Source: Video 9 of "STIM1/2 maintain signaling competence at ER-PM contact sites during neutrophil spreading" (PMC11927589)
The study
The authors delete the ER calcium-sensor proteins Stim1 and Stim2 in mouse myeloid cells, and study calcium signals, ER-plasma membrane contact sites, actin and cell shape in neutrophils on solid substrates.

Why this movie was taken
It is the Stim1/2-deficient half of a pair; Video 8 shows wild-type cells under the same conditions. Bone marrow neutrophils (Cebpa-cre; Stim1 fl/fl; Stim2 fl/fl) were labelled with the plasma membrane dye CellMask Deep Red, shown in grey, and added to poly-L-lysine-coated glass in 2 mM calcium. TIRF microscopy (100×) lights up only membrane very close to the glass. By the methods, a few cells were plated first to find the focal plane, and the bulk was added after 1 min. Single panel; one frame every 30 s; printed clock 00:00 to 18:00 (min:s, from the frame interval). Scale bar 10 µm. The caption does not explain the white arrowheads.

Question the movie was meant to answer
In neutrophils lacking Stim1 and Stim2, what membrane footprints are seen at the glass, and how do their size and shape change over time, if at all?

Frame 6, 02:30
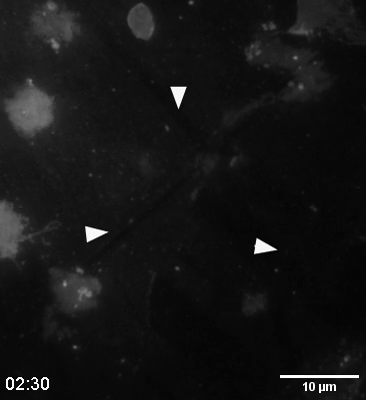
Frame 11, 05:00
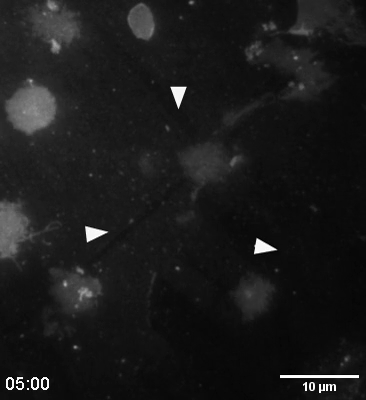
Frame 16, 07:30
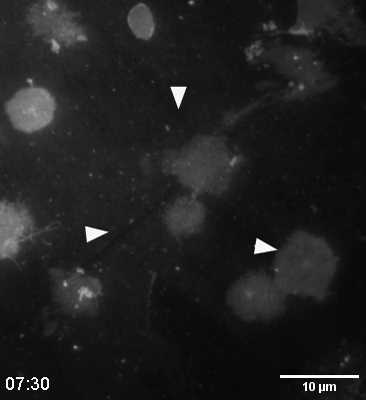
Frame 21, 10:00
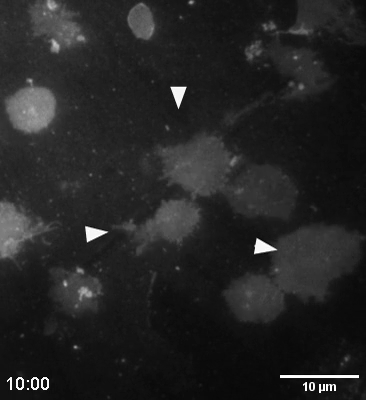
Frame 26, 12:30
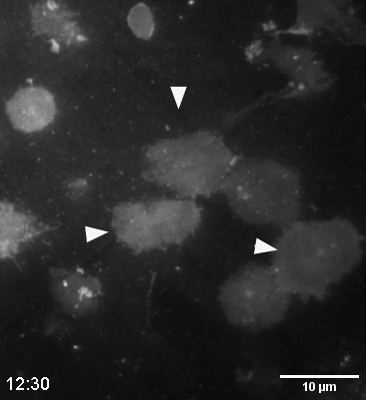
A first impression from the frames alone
Footprint jumps from a speck to about 8 µm in one 30 s interval, then pauses. The frames show a 1-2 µm speck at 06:30, a fairly even disc about 8 µm across at 07:00, and little more growth by 07:30. The cell beside the central one repeats this more slowly (speck at 08:00, dim patch at 08:30, broad by 09:00-10:00). The new contact is dim and even, with no bright advancing rim. That would fit an underside already flattened just above the evanescent field that drops in together. Active protrusion at known neutrophil rates could also cover the distance. If the drop is real, footprint growth in TIRF would overstate how fast STIM-deficient cells protrude.

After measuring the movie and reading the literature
Cell footprint fills in within 30 seconds
One of five STIM-deficient neutrophils went from a 1 µm dot to a nearly cell-wide contact disc between two frames, but all three wild-type cells measured did the same or faster, and 30 s frames cannot show whether the membrane spread outward or dropped into place.

What cannot be settled comes first: at 30 s per frame, with one TIRF channel, nobody can see whether the membrane spread outward or dropped into view.

The jump itself is real. Cell R shows almost nothing at 06:00, a 1.25 µm speck at 06:30 and a 46.5 µm2 disc, 7.7 µm across, at 07:00. It slows to 51, 53 and 55 µm2 and then grows again to about 82 µm2. The step survives thresholds of 8 to 30 counts, and drift, focus and illumination are steady across it. C2 repeats it more slowly, gaining at most 20-33 µm2 per frame.

It is neither typical of the STIM-deficient cells here nor special to them. A gain of 40 µm2 or more in 30 s occurs in 1 of 5 mutant cells and in 3 of 3 wild-type cells. Fig. 4C plots near-vertical wild-type traces and a few steep mutant ones. Fig. S3C fits sigmoids to wild-type footprints and reports their steepness. Fig. 6F shows only mutant averages, which hide steps.

For a drop: the disc is even, has no rim, and is about as wide as an unspread cell. Wild-type cells show dim broad signal before the bright footprint, and inhibiting PLC lowers final area without changing the Hill coefficient. Against it: in R no dim membrane is detected around the speck one frame earlier, though membrane above the evanescent field would be invisible. A rimless disc is also what active spreading leaves once the fast phase is over.

For spreading: the gain averages 1.5 µm2/s, against about 3 µm2/s in human neutrophils on antibody, where adhesion alone was rejected as the driver (PMC9455874). The edge needs about 0.11 µm/s; one mutant cell in Video 11 moves its front at roughly 0.2 µm/s. Point contact, lag and then spreading is described for T cells in TIRF (PMC4361759).

I therefore read R as ordinary rapid contact spreading made step-like by sampling (60%), with docking of a pre-flattened underside (25%) or a settling cell (13%) still open. These odds are inference. The claim that TIRF overstates protrusion in mutants is untested; since wild-type cells jump more, any such bias would affect both. Why R outpaces the other four mutant cells is unexplained; incomplete deletion is possible but cannot be tested here. TIRF at 1 s or faster with interference reflection, with and without an actin inhibitor, would decide it.

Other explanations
1) Underside already flattened just above the evanescent field drops in as a unit: about 25%. Test needed: sub-second TIRF with interference reflection; cannot be run here. For: even, rimless disc; close to the projected size of unspread cells, about 8-9 µm by eye in DIC; WT cells show dim broad signal before bright footprints; S3C Hill result above. Against: at frame 14, rings 2.5-5 µm from the speck read 0.7-1.1 counts versus 0.3-1.0 in control spots, so no overhang is detected in R. This null excludes only membrane shallow enough to give signal. A round cell touching at a point would have to flatten first. An even disc is also expected of active spreading imaged after the event. 
2) A loosely attached cell settled or tipped down between frames: about 13%. One WT cell in Video 6 goes from defocused to a flat disc about 9 µm wide within roughly 12 frames, but it is atypical and may be damaged. 
3) R escaped Cre deletion, which would explain one fast cell among slower ones: untested, no genotype marker in the movie; compatible with any of the above. 
4) Focus, drift, illumination or splice: under 2%.

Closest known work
Nearest: PMC9455874 (opened, selected passages): human neutrophils on IgG imaged by RICM; sigmoidal contact-area curves, about 3 µm2/s whatever the ligand density; adhesion-only spreading rejected in favour of protrusion. Same: abrupt growth then plateau, same active-versus-passive question. Differs: human, antibody-coated glass, no STIM loss. PMC4361759 (opened, selected passages): T cells in TIRF show submicron contact spots, then spread after a lag of about 1 min; differs in cell and surface. PMC4528201 (opened, selected passages): monocytes on fibronectin by IRM; small contact expands to a large area; differs in cell and ligand. PMC11927589: the source paper. Left as new: only that one STIM-deficient cell on PLL shows the fast step.

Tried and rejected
First radial profile was seeded on the neighbouring cell by mistake and redone on the real speck. Focus, drift, illumination and threshold choice rejected as causes. A dim overhang before the jump was sought in R and not found; counting area above low thresholds in Video 8 does find faint broad signal before bright footprints. Half-plateau areas understated C2's largest step (13 µm2) and fail in WT before contact, so all cells were re-measured at fixed thresholds, which raised C2 to 20-33. WT cells W1 and W2 are bright and saturate, so their areas depend on threshold (60-160 µm2 per step), but none falls below 59. Automated outlines in Video 11 fail in several frames; only approximate front positions are used.

